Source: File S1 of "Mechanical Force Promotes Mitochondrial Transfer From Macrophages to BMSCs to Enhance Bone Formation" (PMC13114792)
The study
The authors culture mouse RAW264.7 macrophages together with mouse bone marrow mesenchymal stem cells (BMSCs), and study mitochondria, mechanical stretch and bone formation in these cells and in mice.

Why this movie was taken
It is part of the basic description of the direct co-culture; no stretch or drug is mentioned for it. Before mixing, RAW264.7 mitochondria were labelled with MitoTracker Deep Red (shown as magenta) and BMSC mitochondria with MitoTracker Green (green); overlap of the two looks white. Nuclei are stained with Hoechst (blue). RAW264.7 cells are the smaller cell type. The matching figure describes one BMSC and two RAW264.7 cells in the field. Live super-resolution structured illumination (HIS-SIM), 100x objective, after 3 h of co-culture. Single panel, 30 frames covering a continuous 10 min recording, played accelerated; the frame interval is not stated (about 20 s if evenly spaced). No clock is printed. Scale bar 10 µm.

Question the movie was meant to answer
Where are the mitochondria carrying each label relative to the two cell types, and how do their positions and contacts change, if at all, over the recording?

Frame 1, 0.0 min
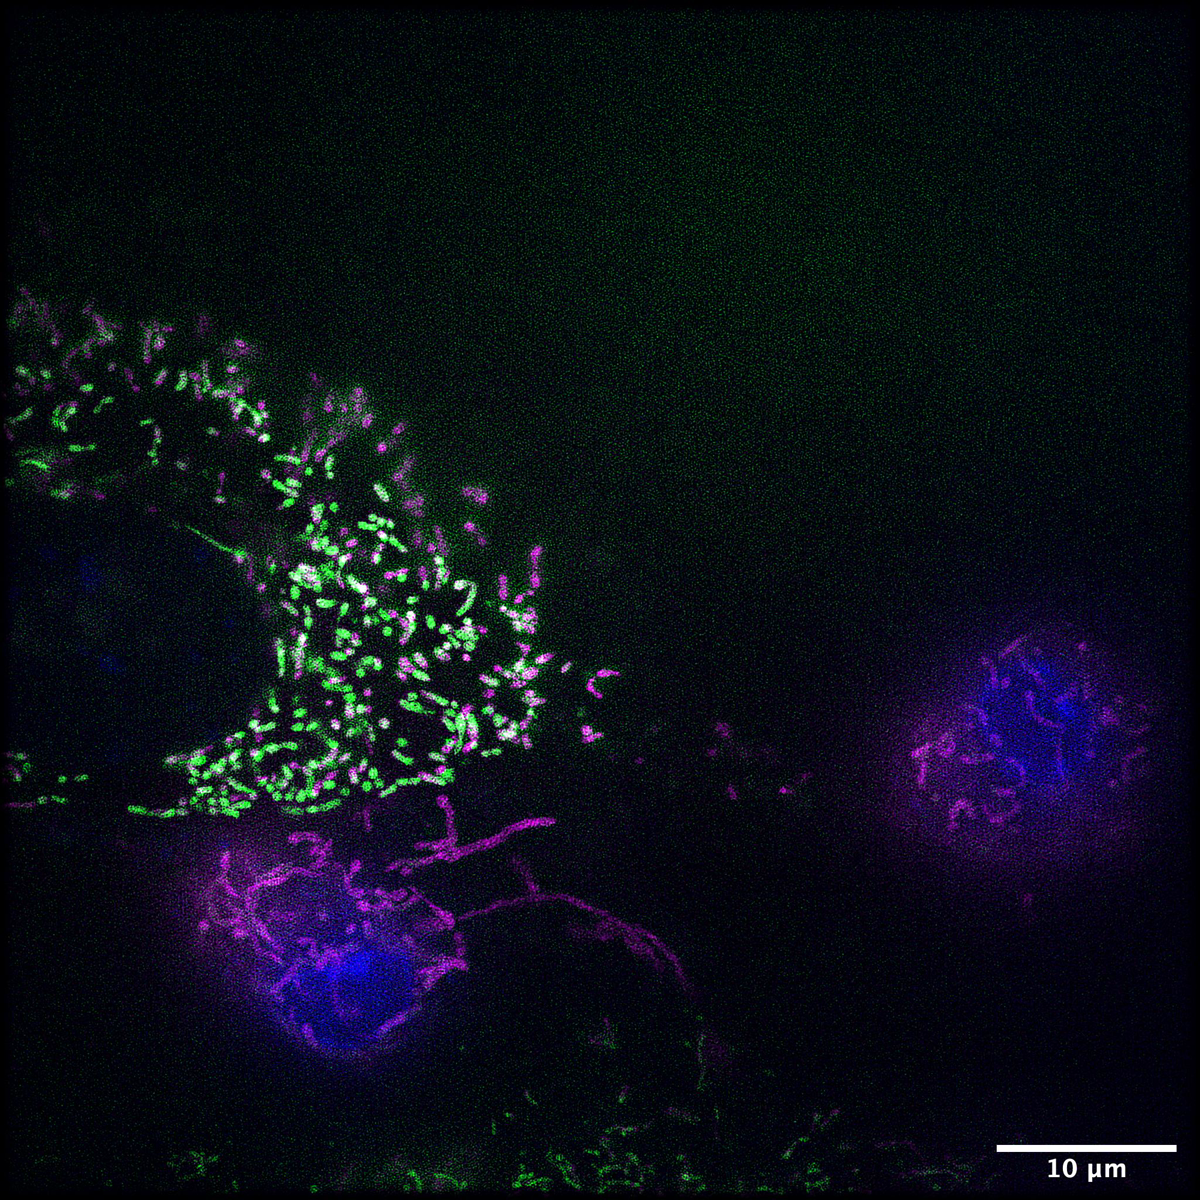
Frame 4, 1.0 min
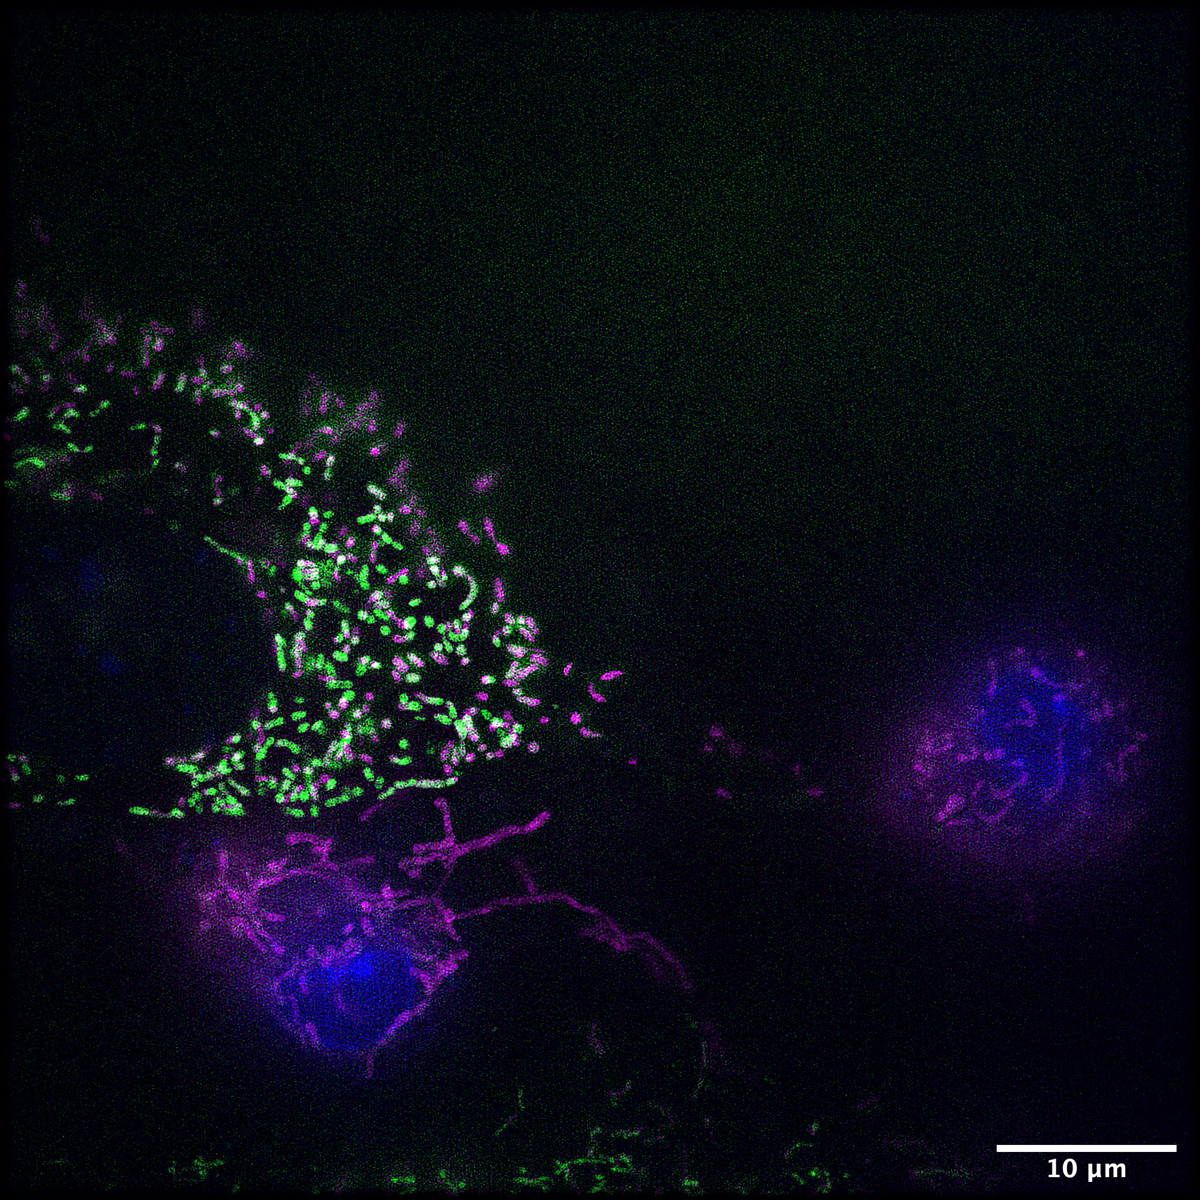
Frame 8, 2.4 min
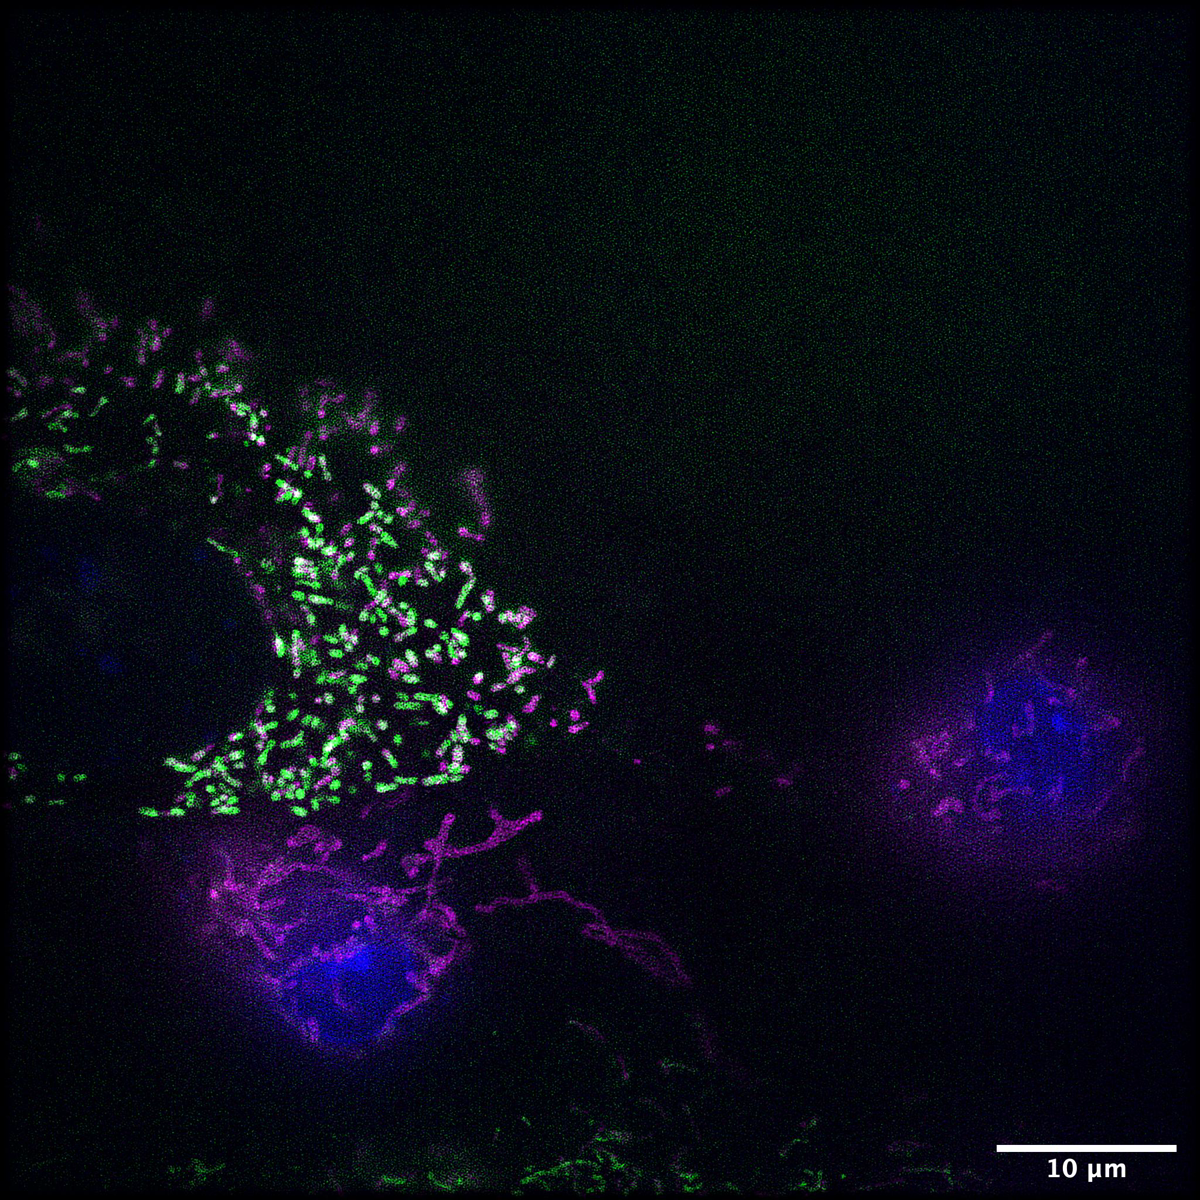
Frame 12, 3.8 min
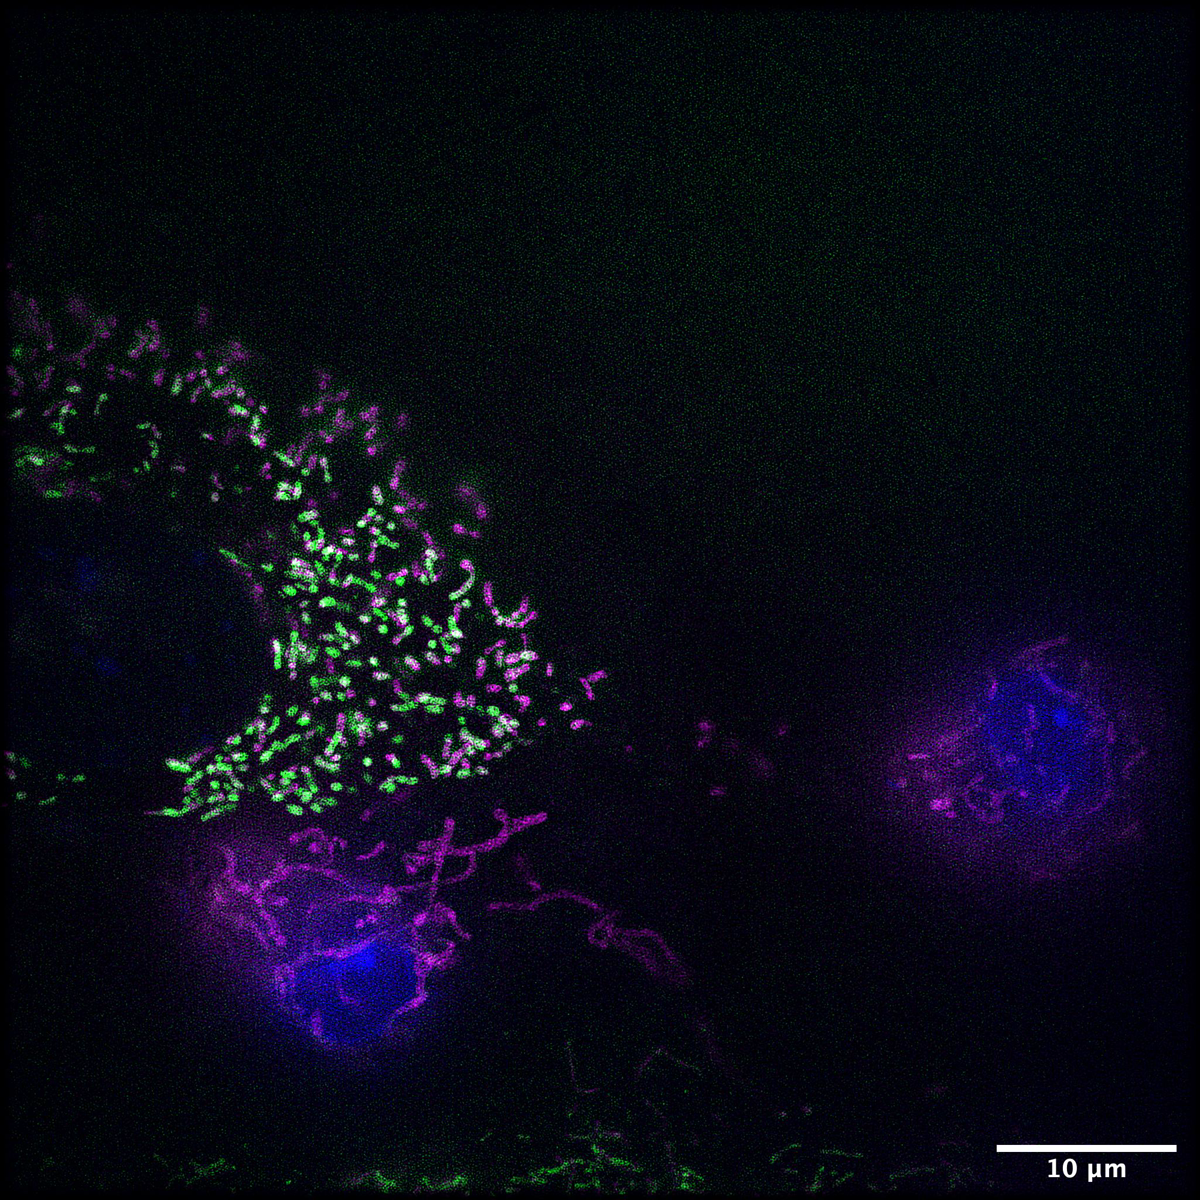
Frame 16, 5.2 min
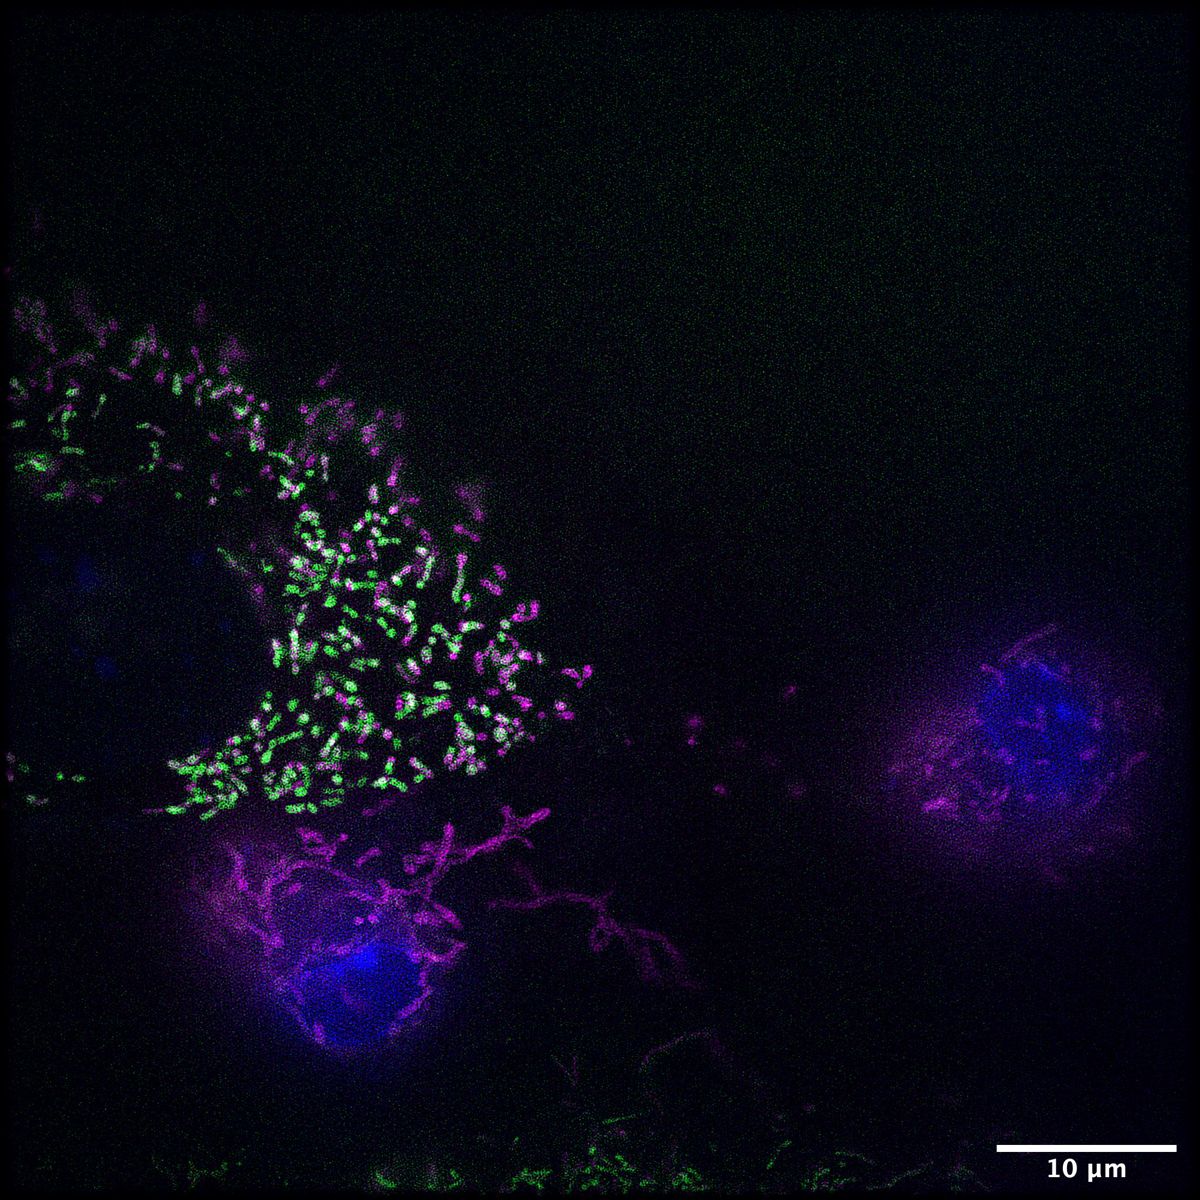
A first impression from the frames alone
Graded sorting of the two dyes inside one cell: Green near the nucleus, Deep Red at the edge. The BMSC holds a continuum of mitochondria, from Green-dominated beside the nucleus through double-labelled to Deep Red-dominated at the free margin, and the order is kept for 10 min. Possible causes are incoming organelles held at the edge, peripheral mitochondria with higher potential taking up leaked Deep Red, weaker Green loading at the edge, or axial chromatic offset in the thin lamella. The background states the overlap but not this spatial order.

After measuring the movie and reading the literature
Magenta cell edge is partly a focus mismatch
In the one stem cell filmed, mitochondria look greener inside and more magenta at the free edge, but most edge mitochondria also carry green dye that is out of focus, so about half of the apparent sorting is optical and the cause of the rest is untested.

First, what cannot be tested: there are no beads, z-stack, BMSC-only culture or genetic tag, and only one cell in one movie. The cause is therefore inferred.

The colour order is real as displayed. In 7 of 7 frames, mitochondria farther from the stem cell nucleus have a higher Red/Green ratio (Spearman 0.54-0.58). The channels agree laterally within 1 pixel.

It is not a clean sorting of organelles. At the free margin, red mitochondria are sharp while green forms a haze under them. Of 683 red margin detections over 30 frames, 593 have green above background; these are repeated views of about 20 objects per frame. The green is also well above bleed-through: green/red is 0.45 there against 0.115 on macrophage mitochondria, higher in 30/30 frames. The haze follows its own objects: r 0.83-0.86 with same-frame red, 0.56-0.68 with red from other frames. Around red objects in frames 1-10, green half-width is 5.1 px at the margin and 3.9 px inside, while red stays at 3.2-3.4 px. Integrating all light cuts the edge-to-interior gradient from 1.55 to 0.81 log2 units, in 30/30 frames. So about half is focus-dependent.

It is also not a property of every edge. The lower edge, beside the macrophage, is green-dominated in 30/30 frames. Nearness to that donor cell does not predict Deep Red.

The leading reading is a focus difference between the colours over a cell of uneven height, with green bleaching adding to it (about 55%). Several results go against it as the whole story. Half the gradient survives integration. Low-pass ratios follow distance as well as object ratios do. A band-pass sharpness test gives the opposite sign at the right tip in 27/30 frames, and local sharpness there is equal by frame 30. The expected reverse, red blurred where green is sharp, is seen at the inner left but does not hold in the measurements after frame 10. Simulated blur explains frame 1 but not frame 30. Uneven dye loading or loss may supply the residual; held incoming mitochondria are unlikely.

The source shows this same cell in Figure 1F without mentioning the gradient. Known papers cover the ingredients: axial colour shift (PMC5954143), dye moving without mitochondria (PMC13030966, PMC10917768) and natural perinuclear-to-peripheral gradients (PMC8301041). What remains new is one unexplained residual in one cell. The useful message is a caution: white versus magenta here should not be read as 'integrated' versus 'newly transferred' without focus-matched channels.

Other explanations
1. Uneven dye loading, retention or loss within the BMSC (less Green, or more leaked Deep Red, at the edge): about 33% as largest contributor, and the most natural source of the residual. For: residual 0.81 log2 in 30/30 frames; low-pass trend. The version 'edge has higher potential' is disfavoured: PMC8301041 cites a perinuclear-to-peripheral potential gradient and reads it as higher demand near the nucleus. Untested here.
2. Incoming macrophage mitochondria held at the free edge: about 8%. For: late right-margin ratio about 3.0, like RAW mitochondria. Against: green present in 593/683 margin detections above bleed-through; the edge nearest the RAW cell is green-dominated in 30/30 frames. Entry elsewhere, or fusion with host mitochondria, is not excluded.
3. Faster green loss at the edge: contributes late (integrated green falls to 31% at the margin, 53% inside) but cannot create the gradient already in frame 1. About 3% alone.
4. Lateral misregistration: <1%, offset at most 1 px.

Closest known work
PMC13114792 (opened, source): same cell in Figure 1F; colour gradient visible, not described.
PMC5954143 (opened passages), nearest for the best explanation: axial and lateral chromatic shift can lead to incorrect conclusions in multicolour images, including SIM. Same kind of artefact; not mitochondria in co-culture.
PMC13030966 (opened passages): MitoTracker CMXRos, Deep Red and Green reach neurons without the genetically tagged astrocyte mitochondria. Same caveat; no radial order.
PMC10917768 (opened passages): Mitotracker Red and Green signals transfer without mitochondria, needing contact; washing did not prevent it. Red blood cells and macrophage-derived donors; no radial order.
PMC8301041 (opened passages): protein gradients from perinuclear to peripheral mitochondria; nearest biological precedent for a within-cell gradient; no two-dye ratio.
PMC9896036 (opened passages): same dye pair, macrophage to MSC, 0-24 h; no radial order in passages read.
Left as new: only the unexplained residual ratio gradient in one cell.

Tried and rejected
Distance-transform zones mixed nuclear and outer edges (replaced by). A blur-and-shift search returned nothing. Band-pass sharpness gave mixed signs, possibly noise in weak green; kept as evidence against. The 'low_edge' windows of checks and the lower strip of a check lay on the RAW cell, not the BMSC edge; discarded and replaced by a strip that follows the lowest BMSC mitochondria. The statement that inner zones differ by 'only 0.2' holds for frames 1-10; from the same peaks it is about 0.33 in frames 21-30. Contrast-corrected correlation did not remove the trend.

